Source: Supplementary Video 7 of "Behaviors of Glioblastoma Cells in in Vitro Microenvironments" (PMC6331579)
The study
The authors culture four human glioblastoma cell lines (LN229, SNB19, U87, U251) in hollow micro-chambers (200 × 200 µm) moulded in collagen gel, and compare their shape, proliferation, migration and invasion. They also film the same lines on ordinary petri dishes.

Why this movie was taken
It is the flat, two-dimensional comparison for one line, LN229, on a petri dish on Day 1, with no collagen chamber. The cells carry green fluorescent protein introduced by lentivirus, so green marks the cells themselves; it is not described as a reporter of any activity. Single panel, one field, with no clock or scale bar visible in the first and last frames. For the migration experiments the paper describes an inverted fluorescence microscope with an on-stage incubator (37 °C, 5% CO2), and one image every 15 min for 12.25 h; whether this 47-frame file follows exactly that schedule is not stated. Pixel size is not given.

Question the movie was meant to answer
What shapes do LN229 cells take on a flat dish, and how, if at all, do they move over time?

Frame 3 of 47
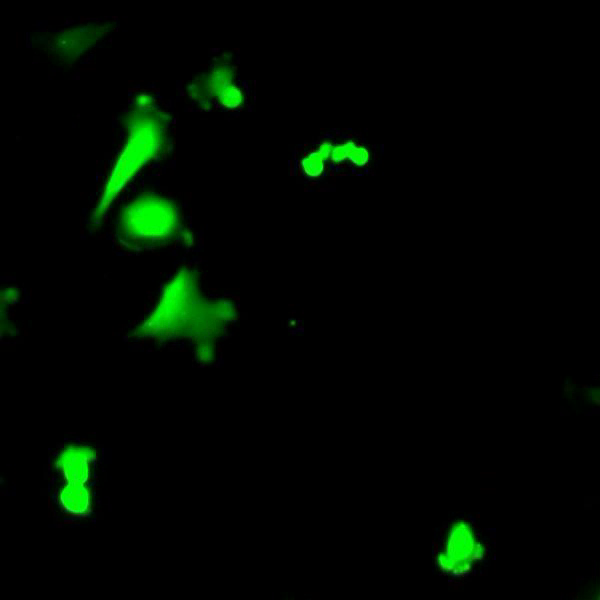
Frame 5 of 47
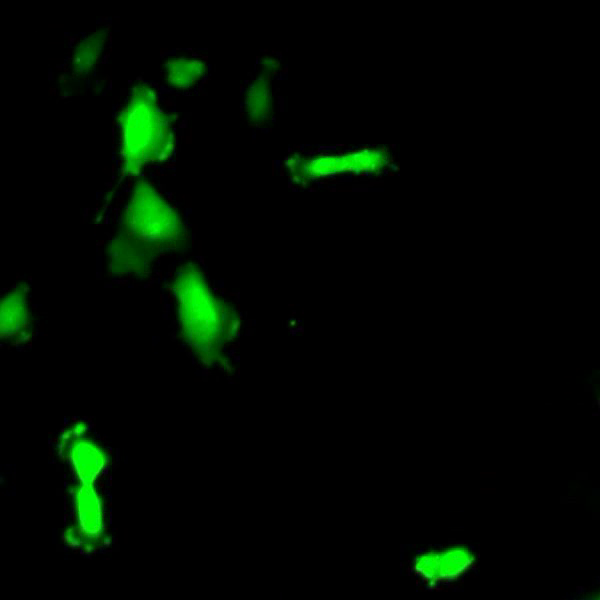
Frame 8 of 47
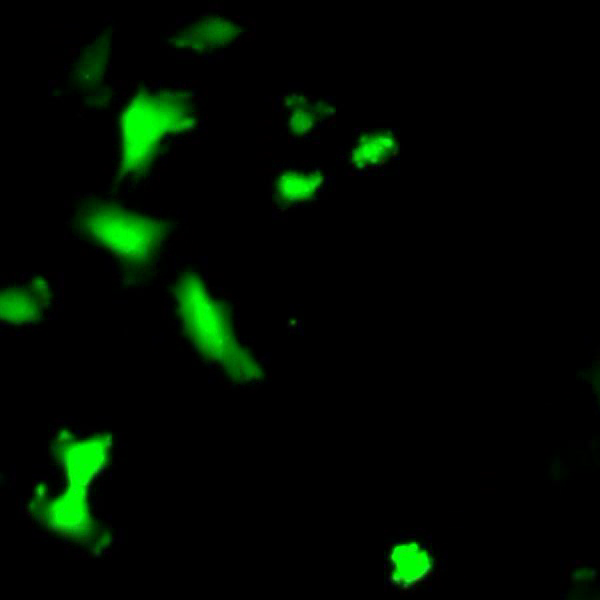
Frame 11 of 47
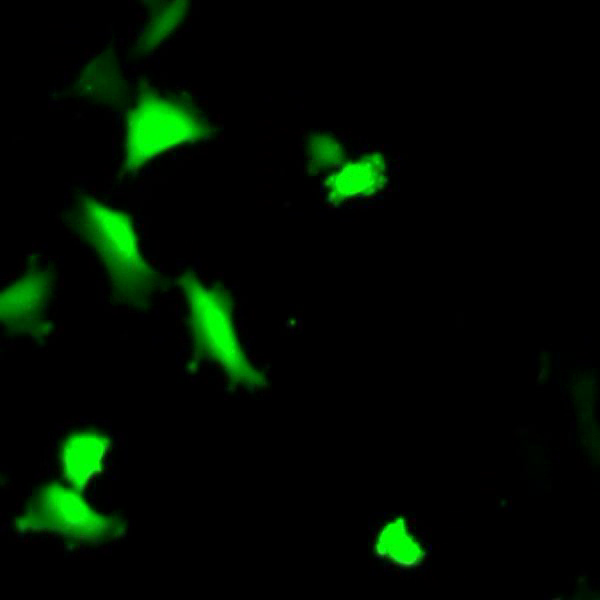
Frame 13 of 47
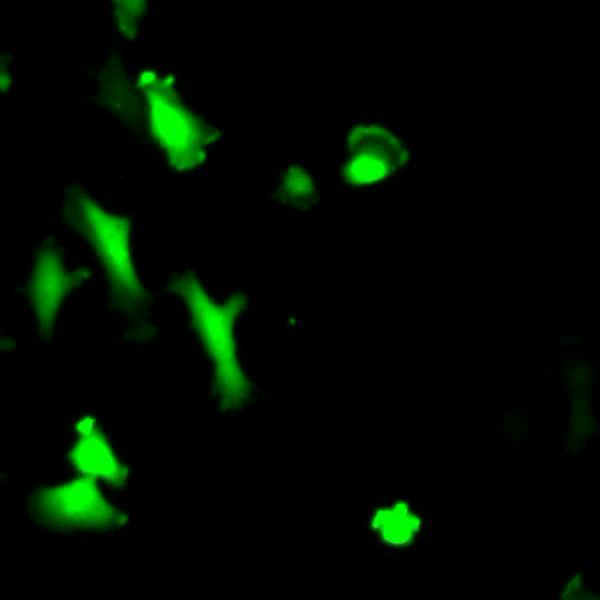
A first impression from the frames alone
Sisters that appear fully parted come back together and emerge as one polarised crawler. Seen: the stretched pair becomes two separate compact bodies in frames 8-9, one blebbing mass by frame 11, and one body behind a single fan by frame 13. No second daughter leaves afterwards. Established: late bridge regression makes binucleate cells, which is one route to tetraploidy in tumours. Inference: a bridge too thin and dim to see may have remained and reopened, which would mean that a visible gap is not evidence of abscission. Overlapping bodies and true fusion remain possible.

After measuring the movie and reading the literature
Parted sister cells rejoin and crawl together
In one of about five divisions in this film, two daughter cells look fully parted for two frames, then come back together into one body that carries the fluorescence of both and crawls as a unit; a cell division that failed at its last step is the likeliest cause, but without nuclear or membrane markers this is untested.

The decisive tests are missing. Nuclei, membrane and midbody are unmarked, so whether two sisters share one cytoplasm cannot be settled from this file. What follows is one event, in 1 of about 5 divisions.

A round LN229 cell divides in frames 1-4 and its daughters stretch apart in frames 5-7. In frames 8 and 9 they are two compact bodies. In frame 10 they touch each other and a dim neighbour, in 11 there is one bright mass, and from 13 one body behind one fan. The first reader saw this correctly.

I added up the GFP. The joined pair holds 353k units in frame 7, the separate daughters 381k together in frame 8, and the crawler 392k in frame 17. The crawler therefore carries about both daughters. The sum is not exact: it drifts by 10-16% while the cell is in view, and drops when the edge cuts it. The dim neighbour is unchanged, so it was not a partner.

The gap is 26 pixels wide and no bridge is visible. A thread fainter than about three grey levels would not survive this compressed file, so the absence is weak evidence either way.

Afterwards the cell moves as a unit. It has one strong core in 33 of 35 frames, whereas the bottom-left pair, which stays two cells, has two or more in 40 of 45. Only frames 13-22 show the whole cell; later it touches the top edge. A dark band sometimes makes body and crescent look like two parts, but the crescent has less signal than a daughter and fades.

Other pairs urge caution. A later pair closes up in frames 43-44 and is two again by 47. The bottom-left sisters stay in contact. An SNB19 mass that looks single opens into two lobes. Overlapping cells also add their signal, so sum and outline do not prove fusion.

My reading is late cytokinesis failure, with an uncut bridge reopening (55%). Stable overlap follows (28%), then true re-fusion (8%) and engulfment (6%).

The paper does not describe it; it leaves dividing cells out of tracking, and its dish figures show morphology, proliferation and migration only. The nearest work I opened films furrows that reverse in sarcoma cells; induced bridge regression is also known. What is left is one pair that looked parted before rejoining, which suggests, for this pair only, that a visible gap in a cytoplasmic GFP film did not mean lasting separation.

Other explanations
1. Two intact sisters stacked or tightly apposed, about 28%. For: widefield signal also adds when cells overlap; LN229 sisters often re-contact (bottom-left pair; late pair closes to one strong peak in frames 43-44 and shows two in 45-47); an SNB19 mass that looks single opens into two lobes over 47 frames. Against: one core in 33 of 35 frames, also when spread and unsaturated (28-36); but part of the cell is beyond the edge from frame 23.
2. True fusion after complete abscission, about 8%. For: no bridge seen. Against: a hidden bridge is simpler and not excluded.
3. Engulfment of one sister (cell-in-cell), about 6%. For: summed signal. Against: no round inner body or vacuole rim; GFP could hide one.
4. One sister lost, crawler is one daughter, under 2%. Against: about double the GFP.
5. Tracking swap with the dim cell, or repeated frames, under 2%. Against: dim cell signal unchanged; all frames differ.

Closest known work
Nearest, PMC2669054 (opened): myxofibrosarcoma lines filmed every 15 min; the furrow begins, stops and reverses, giving a binucleate cell; only one cell seemed to fuse with another. Same: spontaneous reversal in a tumour line. Differs: reverses mid-furrow, before daughters look separate; nuclei visible.
PMC6702736 (opened in passages): fibroblasts held at the bridge stage in suspension; some become binucleate by furrow regression after re-adhesion. Differs: induced.
PMC5120486 (opened): lamin A/C-depleted ovarian cells, daughters fail to separate and fuse back; 0 of 50 in controls.
PMC4910772 (opened): long nanotubes block cytokinesis. PMC5438690 (opened): cytokinesis failure in spheroids. PMC12217976 (abstract only): BLM-deficient cells abandon cytokinesis.
Left as new: one LN229 pair that looked parted by 26 px for two frames before rejoining. Eight open-literature searches found no glioma report of this; that is not proof of absence.

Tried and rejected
Residual bridge by 6x gain, log stretch and line profile: nothing above codec noise. Two nuclei by high-pass and contour maps: not seen, but GFP does not outline nuclei reliably, so no evidence for one nucleus. Crescent as the hidden sister: too little signal and it fades; watershed also splits the body itself in frames 15 and 18, so single-frame parts are unreliable. Dim cell as partner: unchanged. Frames 10-12 left out of the sums because the dim cell is included. Saturation (371-519 pixels in frames 11-13) limits those sums. Additivity control: another division, mother 258k (frame 31), joined pair 246-257k (39-40), one daughter 110-114k (41-44); its second daughter was not isolated by the segmentation.

